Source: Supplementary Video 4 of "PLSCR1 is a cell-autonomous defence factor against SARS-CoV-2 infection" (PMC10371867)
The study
The authors study how proteins induced by interferon-gamma in human cells affect SARS-CoV-2 infection. One of them is phospholipid scramblase 1 (PLSCR1). They use gene knockouts, mutants, infection and fusion assays, and fixed and live imaging.

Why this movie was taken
It follows PLSCR1 and virus particles in the same living cells. The cells are A549-ACE2 (human lung epithelial line carrying the ACE2 receptor) expressing GFP-PLSCR1; the main text says the cells' own PLSCR1 was knocked out. The particles are HIV-based pseudoviruses carrying SARS-CoV-2 spike, with mCherry-tagged Gag inside. Green should be GFP-PLSCR1 and magenta the mCherry particles (colours inferred from the labels). Virus was spun onto the cells at 4 °C for 30 min, then cells were imaged at 37 °C on a DeltaVision OMX SR, 63x objective. Single panel, 150 frames, about 1 min apart; printed clock runs from 00:00:16.946 to 02:29:15.526. Scale bar 10 µm. It is one of two example movies.

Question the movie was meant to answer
Where are PLSCR1 and the virus particles over time, and how do their positions relate to each other?

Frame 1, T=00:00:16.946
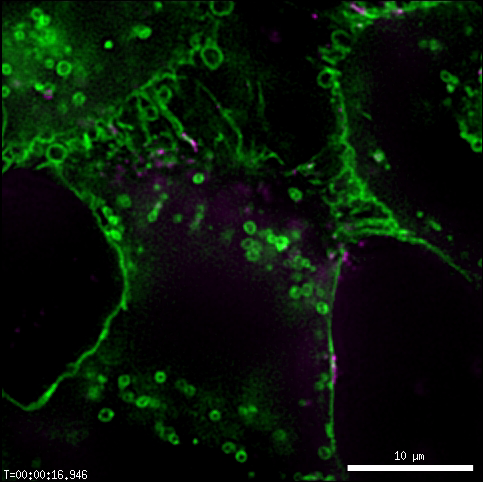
PLSCR1 sits in the lipid bilayer of these lung epithelial cells, on both the cell surface and internal vesicles, which are the two places where spike-bearing particles could fuse. Spike binds ACE2. In other work, it is then cleaved by surface proteases such as TMPRSS2 or, after endocytosis, by cathepsins in endosomes; A549-ACE2 cells are thought to rely largely on the endosomal route. Fusion would release the mCherry-Gag core into the cytosol. The cold spin should have let particles bind while holding back uptake, so warming starts entry more or less together, and the movie asks whether particles meet PLSCR1 on the way in.

At this start, GFP-PLSCR1 outlines cell borders and thin, filopodia-like protrusions, and it rims many round vesicles about 1 µm across, whose hollow centres place it in the limiting membrane. These are probably endosomes or lysosomes, though no marker identifies them. Most distinct particle signal lies along borders and protrusions, including an elongated patch at the end of one protrusion, probably several particles, since one virion is too small to resolve. That fits virus still mostly at the surface. A few vesicles already overlap mCherry, which could be early uptake or particles lying above or below them. Most vesicles carry PLSCR1 without visible virus, so its presence there does not require a particle.

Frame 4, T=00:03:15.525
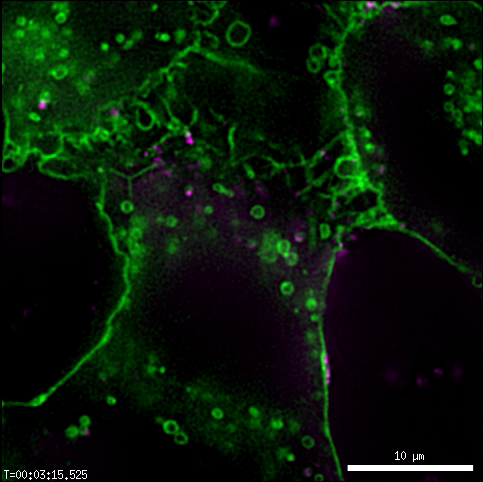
The cells are actively remodelling their PLSCR1-bearing membrane within minutes of warming, while much of the bound virus stays at the surface. Folds and protrusions along the borders reshape from minute to minute, and rings up to about 2 µm wide appear beside them. These could be ruffles, or macropinosomes closing off, but one optical plane cannot show whether they have sealed. The internal vesicles move too far between frames to follow individually, which suggests motor-driven transport, perhaps with some drifting out of focus.

The virus moves less. The patch on the protrusion persists and draws in from a streak to a compact pair of spots, as if the particles shifted together with the membrane holding them. The patch along the central cell's long border also stays put. In the upper-left cell, an mCherry spot remains close to PLSCR1 vesicles, whereas a new bright spot in the central cell has no clear PLSCR1 rim. Virus and PLSCR1 therefore meet at some sites but not all, and nothing yet shows fusion.

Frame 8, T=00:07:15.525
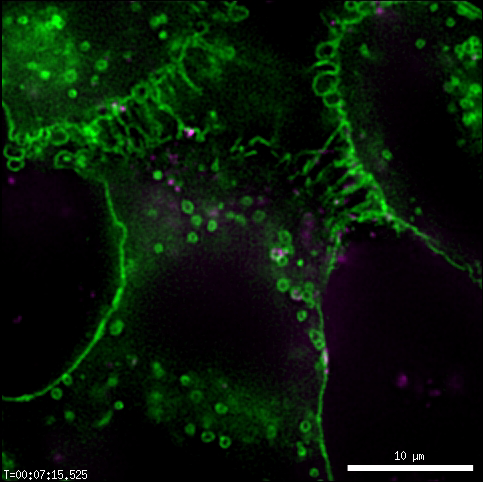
Some virus now appears to occupy PLSCR1-rimmed compartments, the clearest sign so far of uptake. In the central cell, near its long border, a vesicle cluster stays in roughly the same area. mCherry was mostly beside these vesicles at first, but over the next minutes it overlaps them, and two vesicles now hold it inside or against their PLSCR1 rims. Endocytosed particles were probably delivered there, perhaps by vesicle fusion, although mCherry-positive vesicles could also have moved into the plane. The retained signal is no evidence of fusion, and nearby PLSCR1 vesicles remain empty.

Entry is uneven: the patches on the protrusion and long border persist, and paired spots deeper in the central cell lack PLSCR1 rims. Meanwhile, the contacts on both sides of the central cell organise into comb-like rows of folds or protrusions, probably through actin remodelling. A thin three-way membrane strand disappears within a minute, showing how labile this surface is.

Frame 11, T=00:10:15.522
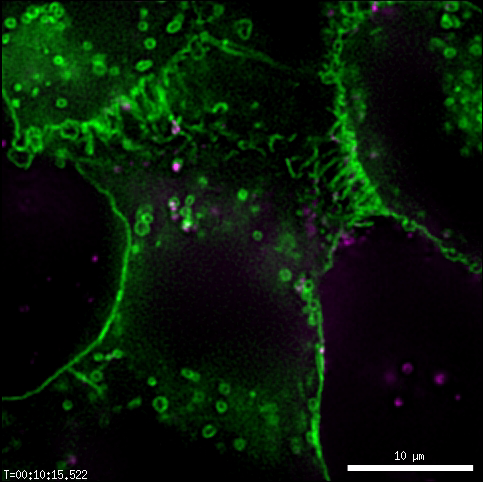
Virus and PLSCR1 now meet in a second part of the central cell, which fits particles continuing to move into endosome-like compartments. The paired spots that lacked PLSCR1 rims at 7 min are replaced within a minute by one brighter spot that fills a small PLSCR1 vesicle, and it persists there through 10 min. mCherry looks displaced to one side of the vesicle, but the two channels are offset by about 0.3 µm in the same direction everywhere, so the virus is probably in the lumen. The pair may have been delivered there together, though a new vesicle entering the plane could look the same. Deeper in, vesicles that were mostly empty now cluster, and several hold mCherry. Near the long border one virus-bearing vesicle remains; the other has probably left the plane.

At the surface, the patch on the protrusion moves about 1 µm toward its parent cell and resolves into two spots, consistent with retraction or actin-driven transport. The long-border patch shrinks, by uptake, dispersal or focus change.

The neighbouring cell with little visible GFP contains round mCherry bodies without PLSCR1 rims, so particles may accumulate without detectable GFP-PLSCR1. Nothing here shows fusion.

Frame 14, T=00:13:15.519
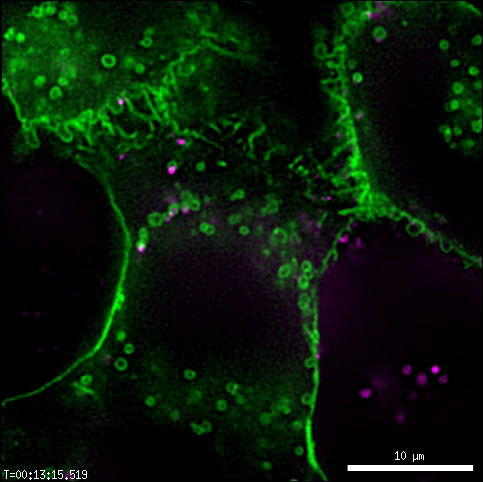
Virus and PLSCR1 now appear to stay together for minutes rather than merely crossing paths. The bright mCherry spot below the upper-left contact stays within the same small PLSCR1 vesicle throughout and drifts less than 1 µm, once the fixed offset between the channels is allowed for. It is therefore probably held in the lumen of an endosome-like compartment rather than docked on its outside. Deeper in, mCherry-bearing vesicles rearrange every minute into a chain beside the dark, probably nuclear, region. Near the central cell's left border, where vesicles were empty, a PLSCR1-associated spot appears at 12 min and is bright by 13 min, suggesting transport, local delivery or entry into the plane. Keeping their mCherry, these compartments give no sign of core release.

At the upper-left contact, the parallel folds splay and curl, yet particles remain on or beside them, so entry is still not synchronous.

The neighbour with little GFP shows more rimless mCherry bodies. They are too large to be single virions, so they may be particle-filled compartments, though autofluorescent lysosomes remain possible.

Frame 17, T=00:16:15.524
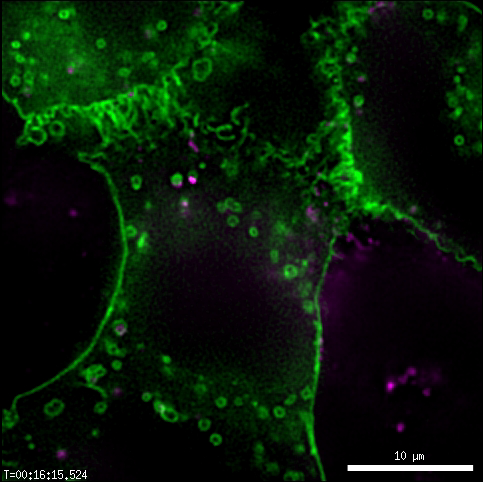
Virus and PLSCR1 keep meeting in mobile compartments, and some mCherry now lies within them. In the central cell, the long-followed spot stays in its small PLSCR1 vesicle through 15 min. By 16 min, two neighbouring vesicles carry mCherry, one dimly inside a clear PLSCR1 ring and the other as a bright spot filling a thin-rimmed vesicle. A second vesicle may have joined the first, but one-minute sampling cannot say which is the original. Both place their virus inside the rim after allowing for the constant offset between channels, which favours luminal particles over docking.

The chain beside the nucleus breaks up within a minute, so it was a passing arrangement. The bright spot at the left border also fades, although PLSCR1 vesicles remain there; transport out of the plane is likelier than core release. Farther down that border, a PLSCR1 ring now encloses mCherry.

Surface virus persists at the upper-left contact as its folds pack together. In the low-GFP right-hand neighbour, rimless bodies regroup, consistent with mobile intracellular compartments, and a row of virus spots lines that cell's edge beside the three-cell contact.

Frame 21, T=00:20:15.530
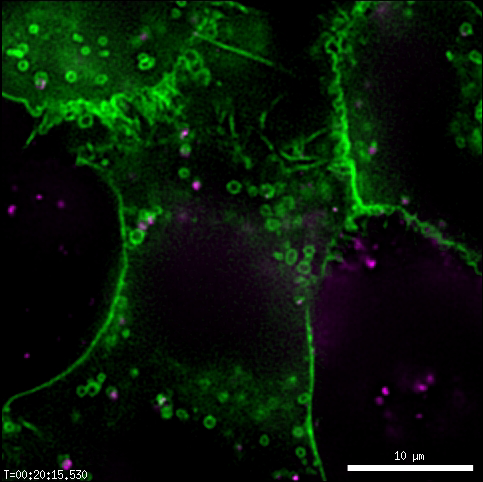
Virus is now found with PLSCR1 in several cells, and the shared compartments keep being carried around. In the central cell's upper cytoplasm, mCherry-bearing vesicles change arrangement every minute, so I can no longer follow the earlier spot with confidence. Each frame still shows PLSCR1 vesicles with mCherry, and by 20 min two spots lie among vesicles clustered at the left border. A slower vesicle group low in the central cell keeps its mCherry throughout, and vesicles in both upper neighbours carry it too. The apparent crescents all lie on the same side whatever way the vesicles travel, so they reflect a fixed channel offset rather than movement, and the virus itself sits mostly within the rims.

In the low-GFP right-hand neighbour, the rimless bodies line up at 18 min and scatter a minute later, possibly by moving along microtubules. Rimless spots also become more evident in the left-hand one.

Between the upper contacts, curled folds give way to straight protrusions, probably through actin remodelling. Most PLSCR1 vesicles remain empty, and core release remains unshown.

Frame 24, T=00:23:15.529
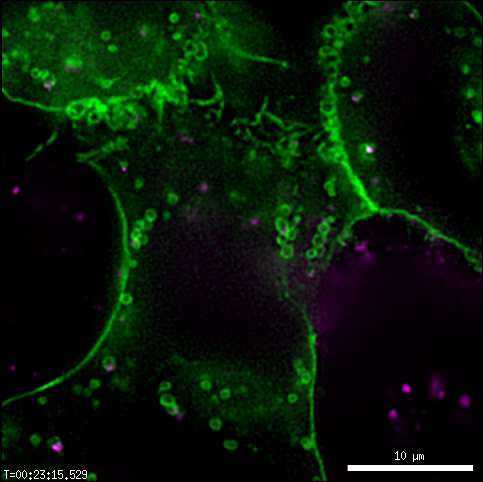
Virus and PLSCR1 now show both a lasting and a fleeting association. In the upper-right cell, one mCherry spot stays within about 1 µm of its position for 3 min. It is dim beside PLSCR1 vesicles at 20 min and bright within a PLSCR1-rich patch by 23 min. Particles may have entered that compartment or come into focus with it, and one plane cannot settle whether they are inside or overlapping.

In the central cell's upper cytoplasm, a bright spot with little rim lies just below a virus-bearing PLSCR1 vesicle at 21 min. A minute later one bright spot fills a small PLSCR1 vesicle, and by 23 min only a dimmer, rimless spot is nearby. mCherry and rim fade together, which fits a compartment leaving focus; the dimming alone does not show core release.

PLSCR1 vesicles toward the right of this cell gather into two short chains, mostly without virus, probably through motor-driven transport. At both upper contacts, membrane folds round into rings and loops, possibly forming macropinosomes, while the protrusions between them become a branched tangle.

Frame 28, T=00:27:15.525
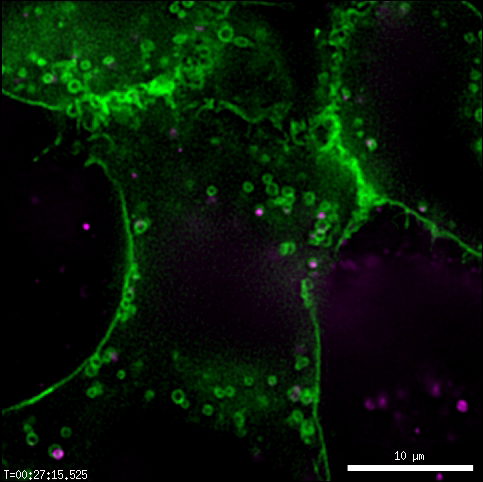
Virus shares a compartment with PLSCR1 for several minutes at some sites, but one of these associations loosens. The upper-right cell's spot stays bright inside a PLSCR1 rim at 24–26 min. At 27 min it is dimmer and lies at the edge of a PLSCR1 ring rather than in its centre, so particle and ring may be separate structures that overlap in depth. In the lower-left cytoplasm, a bright mCherry spot keeps to one side of a PLSCR1 ring from 24 to 27 min, either inside or against it.

In the central cell, the vesicle chains break up within a minute. Vesicles then regroup by the right-hand contact, where several now carry mCherry; transport or local exchange could deliver it. Nearby, a mostly rimless spot stays within about 1 µm while repeatedly dimming and brightening. Focal motion probably explains this, so brief dimming is poor evidence for core release.

A streak of virus below the upper folds drifts slowly without detectable PLSCR1 enrichment. The folds themselves break into short pieces and reform as a wavy ribbon, while a contact loop seen at 24 min is lost within a minute, suggesting that some loops are transient ruffles rather than sealed macropinosomes.

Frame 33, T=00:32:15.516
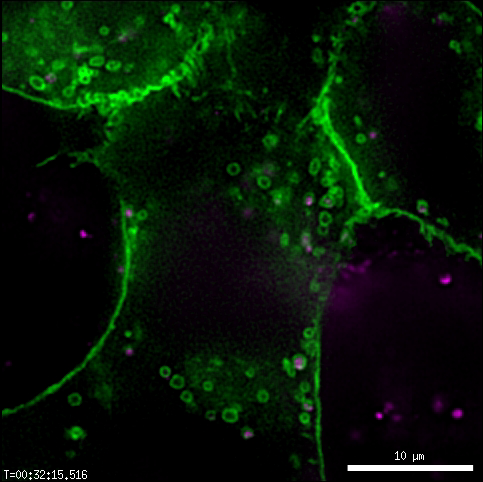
The virus gains a clear shared compartment with PLSCR1 at one site and loses one at another. Low in the central cell, beside its right border, a PLSCR1-rimmed vesicle holds mCherry from about 29 to 32 min while drifting 1–2 µm along the border. Its signal brightens inside the rim, which favours luminal virus. More mCherry-bearing vesicles gather under the upper right-hand contact, though many neighbours stay empty.

In the upper-right cell, the long-followed spot lies beside a PLSCR1 ring at 28 min. That ring is about 1 µm away a minute later, and by 30–31 min the spot is bright again with no clear rim of its own. Docking and separation, or overlap in depth, could explain this. A core leaving the compartment could look similar, but this movie has no fusion marker.

That cell's contact with the central cell changes from a thick, folded band to a thin, straight line by 29 min and largely stays so, probably through actomyosin tension or unfolding. The upper ribbon again breaks into short protrusions.

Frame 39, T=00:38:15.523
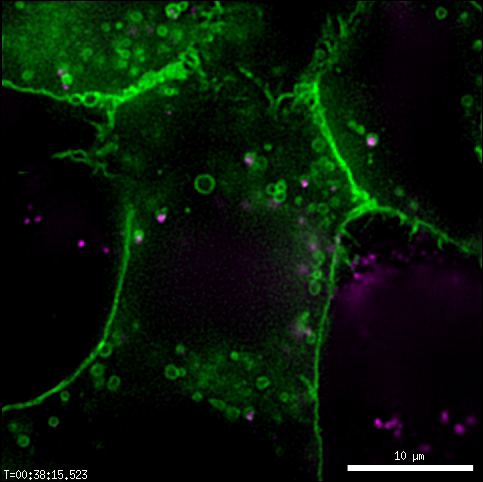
Virus is still being carried inward with PLSCR1. At the central cell's left border, an mCherry spot brightens by 33 min beside a PLSCR1 cluster, then moves about 2 µm into the cytoplasm by 38 min, filling a thin PLSCR1-rimmed vesicle for most of the way. Its stepwise progress of well under 1 µm per minute suggests an endosome moving away from the surface, with virus in its lumen.

In the upper cytoplasm, a PLSCR1 ring about 1.6 µm across appears at 36 min where smaller vesicles lay a minute before. It is irregular at first, with mCherry at its edge, then smooth, round and without visible virus. Small vesicles may have fused, although a large one could have entered the plane. The missing mCherry does not show release, because that virus may only have been docked or passing. Just above, a bright spot inside a rim at 36 min is followed by PLSCR1-associated spots through 38 min.

In the upper-right cell, a bright spot lies inside a PLSCR1 rim again by 38 min. If it is the earlier particle, its rimless phase was not lasting separation, but several spots nearby make identity uncertain.

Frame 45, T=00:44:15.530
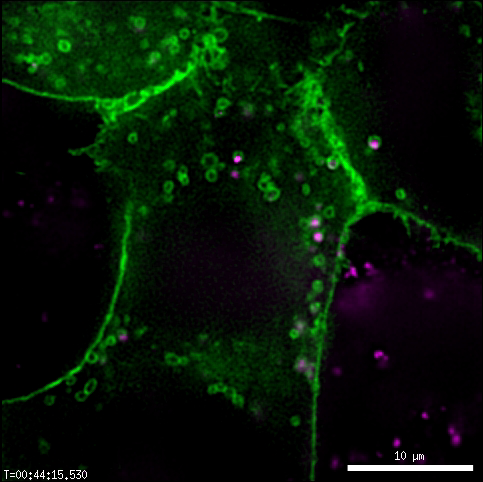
Virus and PLSCR1 now stay together more convincingly. In the upper-right cell, mCherry remains with one nearly stationary PLSCR1 ring throughout and by 44 min fills much of its lumen, making lasting release at 32 min less likely, though identity across that gap is uncertain. Along the central cell's right border, several PLSCR1 vesicles carry virus; two are especially bright by 44 min, suggesting collection in an endosome-rich zone.

The large PLSCR1 ring persists for several minutes without visible virus. A small vesicle touches it at 40–41 min without visibly merging. Beside it, a pair of rimless spots travels together from about 40 min; by 44 min a bright spot there has a PLSCR1 rim while its neighbour does not. PLSCR1 membrane may have reached one particle cluster, or another vesicle may have entered the plane.

The inward-moving left spot dims and is lost by 42 min, probably through focus. The upper right-hand contact broadens into folds again, so its straightening was reversible.

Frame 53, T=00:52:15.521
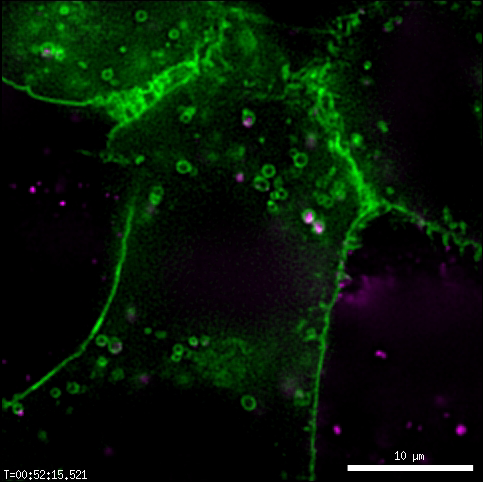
Virus and PLSCR1 can now be followed together in one place for many minutes. By the central cell's right border, two mCherry-bearing compartments stay within about 1 µm of their starting positions throughout, and both are PLSCR1-rimmed by 52 min. The lasting bright signal favours virus retained inside endosome-like vesicles. Farther down that border, most virus-bearing vesicles disappear from the plane by 51–52 min, so only part of this population is held in place.

In the upper-right cell, the long-lived ring keeps its mCherry until 51 min, then both disappear within a minute. Their joint loss suggests that the whole compartment moved away, rather than releasing a core. Conversely, a blurred mCherry spot high in the central cell sharpens from 49 min into a PLSCR1 vesicle with virus inside, probably entering focus.

The travelling pair is dim and rimless at 45 min, but from 47 to 50 min one or the other member is bright inside a PLSCR1 rim; by 52 min one dim, rimless spot remains. Rim and virus brighten and fade together, so some rimless spots are probably PLSCR1 vesicles slightly out of focus. The upper-left contact opens from a line into a ladder of folds, probably through membrane interdigitation.

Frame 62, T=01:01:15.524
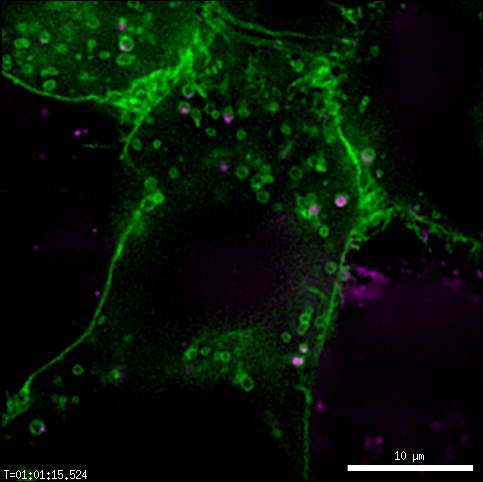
Virus stays with PLSCR1 in individual compartments while those compartments move independently. By the central cell's right border, the bright pair drifts apart from 54 min. One member dims at 55–56 min, but two bright spots are present again by 58 min, which favours focal movement over core release. By 61 min they lie about 2 µm apart, one filling a PLSCR1 ring and the other within a vesicle cluster, so they were probably separate endosomes.

Deeper in, another PLSCR1 ring holds a dim mCherry spot inside its rim from 54 to 60 min, supporting luminal virus. The spot beside it, dim and rimless at 54–55 min, is bright inside a small PLSCR1 vesicle from 56 to 60 min, then dims and loses its visible rim at 61 min. The paired changes fit one virus-bearing vesicle moving through focus better than a passing contact.

More virus-bearing vesicles appear in the upper cytoplasm and low along the right border. Transport may contribute, but empty vesicles also increase, so a shift in focus is likely. In the upper-right cell, mCherry is again inside a PLSCR1 rim, possibly the earlier compartment returning.

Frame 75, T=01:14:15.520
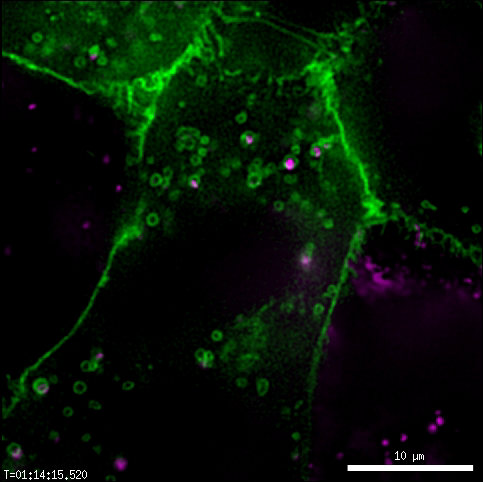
Virus and PLSCR1 are now being carried together as shared compartments, along the cell edge as well as inward. Low on the central cell's right border, a bright mCherry-bearing vesicle barely moves until about 65 min. It then travels about 5 µm up that border by 71 min, still bright and with a PLSCR1 rim in most frames, while smaller virus spots move ahead of it. Its average of about 0.8 µm per minute is far below the speed of a single motor run, so short runs with pauses would fit, as would being carried with the surrounding cytoplasm.

In the upper cytoplasm, by contrast, two sites hold virus from 68 to 74 min while drifting only about 1 µm or less. Both end with mCherry inside a PLSCR1 ring, and in one the intense signal fills the vesicle. Their persistence favours retained particles over core release.

Nearby, mostly empty PLSCR1 vesicles touch for about 10 min without visibly merging, so contact alone need not mean fusion. The low-GFP right-hand neighbour still carries rimless bodies, so visible GFP-PLSCR1 is not required for particle accumulation.

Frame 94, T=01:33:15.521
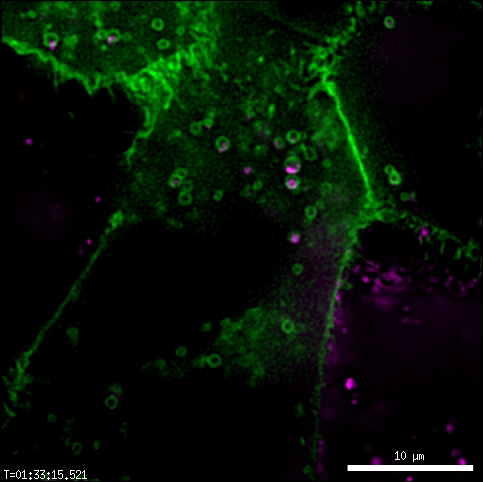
About 90 minutes after warming, virus remains concentrated in PLSCR1-rimmed compartments, strengthening the case for particles held in endosome-like lumens. In the central cell's upper cytoplasm, two large rings contain bright mCherry at 84 min. The group then blurs, and a tight row of bright compartments is in focus at 90 min. By 93 min two remain side by side, each about 1 µm wide with virus within its rim. Their identity across the blur is uncertain, but dimming followed by bright signal again favours movement through focus over core release.

The mCherry crescents lie on the same side of their rings in every cell, as expected from the fixed offset between channels; allowing for it, the virus sits well inside the larger rings.

Virus-bearing vesicles leave the lower-left plane by 85 min, then a few come back into it at 87–91 min. At the upper-left contact, the smooth edge becomes a dense fringe of folds, probably through actin remodelling. In the low-GFP right-hand neighbour, the hazy virus patch resolves into a net of rimless spots and short curved lines, probably as it comes into focus; that pattern resembles folded membrane carrying virus.

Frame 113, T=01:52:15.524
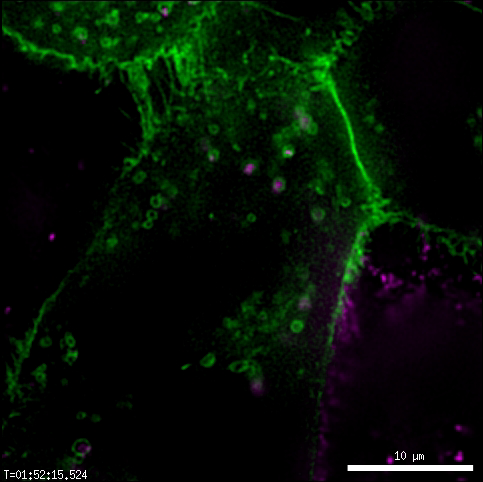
Virus remains inside PLSCR1-rimmed compartments nearly two hours after warming, while those compartments gather and scatter. In the central cell's upper cytoplasm, a ring about 1 µm wide, probably the same endosome-like vesicle, keeps mCherry within its rim from 93 to 109 min while wandering about 3 µm. This favours luminal virus over brief docking. Toward the right border, several bright virus-bearing vesicles assemble by 99 min but largely leave that area by 109 min. Others appear beside the lower PLSCR1-rich membrane at 106–109 min, and by 112 min signals there and above are fewer, dimmer or blurred. Transport and focus change explain this more readily than core release, which this movie cannot report.

Low in the central cell, some PLSCR1 vesicles look elongated by 112 min, perhaps pulled by motors or caught moving. At the upper-left contact, the dense fringe stretches into parallel strands several micrometres long, probably retraction fibres or membrane bridges as the cell edges part. A round PLSCR1 loop there at 109 min is gone by 112 min.

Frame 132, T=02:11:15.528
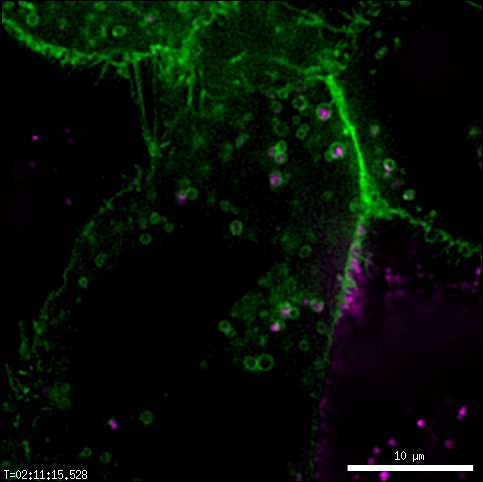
Virus now gathers strongly where the low-GFP right-hand neighbour meets the central cell. Between about 115 and 125 min the bright mCherry there expands roughly threefold, from about 1.8 to 5 µm², into a dense strip some 5 µm long. The central cell's PLSCR1-rich protrusions reach into it and partly overlap it. Virus bound to surface folds may be drawn together along the border; in other cells actin flow carries bound viruses along such protrusions (PMC2518865). Virus-laden membrane rising into the plane, or particles inside the neighbour, could look similar.

In the central cell's upper cytoplasm, one virus-bearing PLSCR1 compartment stays within about 0.5–1 µm for the whole 19 min. Its rim and mCherry blur together from about 115 to 122 min, then sharpen, with virus bright inside the ring by 128 min, so here a fading signal meant focal movement, not core release. Low in the cell, another blurs at 112 min, is in focus a minute later and keeps its virus while drifting about 2 µm by 122 min; several more then join it. Beside the upper right-hand contact, hazy spots sharpen into PLSCR1-ringed compartments by 131 min.

At the upper-left contact, the dense strands thin to a few long tethers, consistent with retraction fibres being lost.

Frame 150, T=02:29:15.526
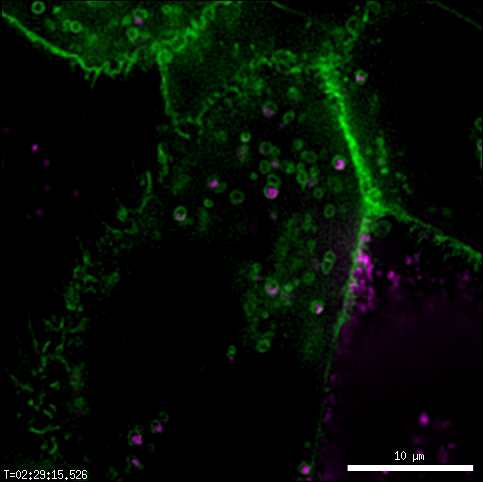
Virus is still held in PLSCR1-rimmed compartments as the movie ends at about 149 min. In the central cell's upper cytoplasm, a bright compartment, probably the one followed before, drifts only about 1 µm in 18 min. It blurs near 137 min, then returns with mCherry filling much of its ring, again favouring retained luminal virus and focal movement. Low in the cell, a bright compartment also stays close to one place from about 133 min, blurring at 137–138 min and returning. Beside the right-hand contact, a virus-filled ring is followed from 143 to 146 min, while smaller vesicles nearby regroup and mostly look empty.

The dense strip of virus at the low-GFP neighbour's border with the central cell persists, about as large and bright as at 131 min. It is therefore a lasting accumulation, although one plane cannot say whether it lies on folded surface membrane or inside that cell.

The left border changes from a fairly continuous edge into a field of short, curved PLSCR1-rich strands, probably actin-driven folds or microvilli cut by the plane. One prominent tether remains at the upper-left contact.

Overall, PLSCR1 occupies virus-bearing and apparently empty vesicles, so it is positioned to meet virus at the surface and inside. Core release or any block to fusion is not shown.

